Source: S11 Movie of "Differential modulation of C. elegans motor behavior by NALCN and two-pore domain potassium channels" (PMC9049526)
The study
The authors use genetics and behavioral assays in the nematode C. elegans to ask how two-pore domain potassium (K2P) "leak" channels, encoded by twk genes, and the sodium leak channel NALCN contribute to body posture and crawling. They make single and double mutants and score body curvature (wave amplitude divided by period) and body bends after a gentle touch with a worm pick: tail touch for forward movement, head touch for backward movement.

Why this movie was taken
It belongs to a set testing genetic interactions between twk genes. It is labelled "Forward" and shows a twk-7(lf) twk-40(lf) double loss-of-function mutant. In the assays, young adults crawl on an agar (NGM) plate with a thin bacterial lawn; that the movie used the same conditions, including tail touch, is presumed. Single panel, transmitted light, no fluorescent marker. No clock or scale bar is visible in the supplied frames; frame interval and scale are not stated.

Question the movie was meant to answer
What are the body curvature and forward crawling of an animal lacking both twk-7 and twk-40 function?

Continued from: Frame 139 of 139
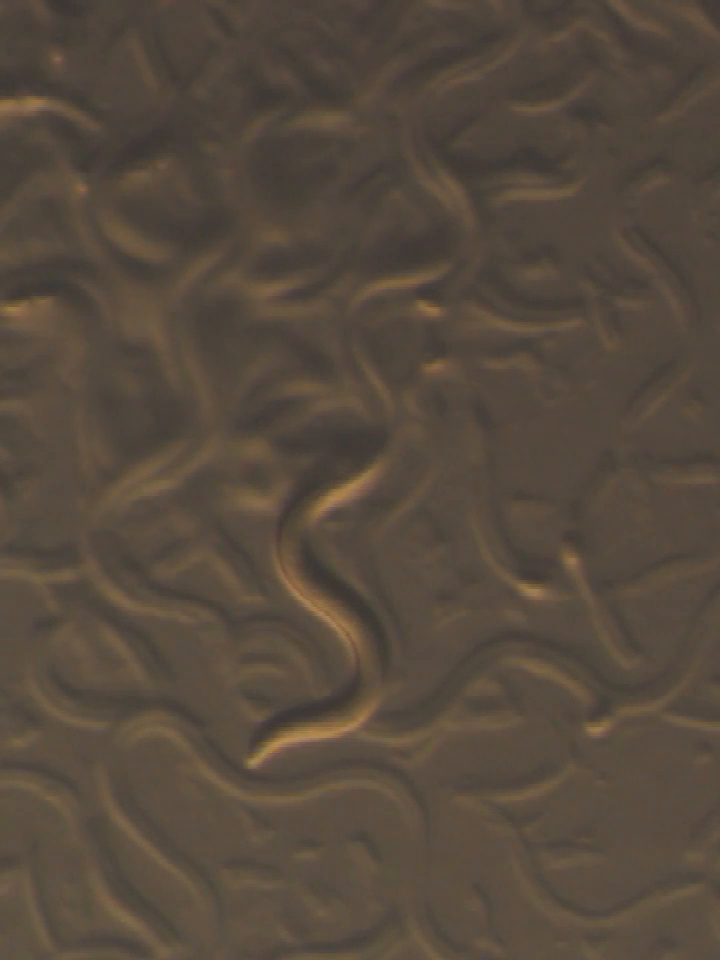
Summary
A crawling *C. elegans* bends because cholinergic motor neurons contract muscle on one side while GABAergic neurons relax the other. B-type neurons normally pass each bend from head to tail. K2P leak channels hold neurons near rest, so losing TWK-7 and TWK-40 should raise excitability wherever they act; TWK-40 is known to regulate the premotor neuron AVA (PMC11811770).

In frame 1 the double mutant lies partly in view, already bent. By frame 19 it is crawling with its presumed head leading. Its front forms a deep C by frame 35, switches side by frame 53 and switches again around frame 81. A second C forms by frame 94, and opposite bending follows at frames 118-131. Another switch begins by frame 136, after which the file repeats one image. Older bends stay nearly fixed on the agar while the body feeds through them, so waves travel rearward with little slip. The head travels about 1.5 body lengths along its track, at a fairly steady pace and without visible reversal. Elapsed time is unknown, and nearly half the frames show no new animal movement.

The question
The movie answers this partly. This animal crawls forward with repeated deep bends on both sides (frames 35, 53, 94, 118 and 131) and gains ground throughout. Loss of both channels therefore leaves alternation and forward propulsion working. Each bend along its track turns it through about 90-130 degrees, against 60-100 in the wild-type animal of the same set and 130-210 in the twk-40(lf) single mutant. Its posture is thus only moderately deeper than that wild type and clearly shallower than the twk-40(lf) animal. This argues against the two losses simply adding, and would fit loss of TWK-7 softening the twk-40(lf) posture. That is a guess, because each movie shows one animal, no twk-7 single mutant is included, and the lawns differ (see 3). Without a frame interval, speed and body bends per minute cannot be given. No touch is visible, so the crawling may be spontaneous.

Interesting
1. The head builds some bends in two steps, loosening and then curling again toward the same side (frames 81-94 and 118-131). A fast head rhythm may ride on the slower body wave. The wild-type animal shows a milder version, so it is probably not specific to the mutant. I am moderately sure of the pattern. Track head and midbody curvature in all genotypes, with calcium imaging of head motor neurons.

2. The head tip slows as some side switches begin and then moves quickly (frames 68-81 and 94-107), yet the body keeps sliding at a nearly constant pace. Thrust from the many bends along the body seems to be buffered from the head's left-right handover. Confidence is moderate. Measure tip and midbody speed against bend phase over many cycles while imaging B-type neurons.

3. The lawn may shape posture. This animal and the wild type crawl on heavily grooved lawns, as does a fairly shallow-bending twk-2(lf); twk-40(lf) animal, whereas the deep-bending twk-40(lf) and twk-40(lf); twk-17(lf) animals are on smooth ones. Ridges could limit bends mechanically or through touch, so genotype and surface are confounded. Confidence is low. Film all genotypes on matched smooth and grooved lawns, and add touch-receptor mutants.

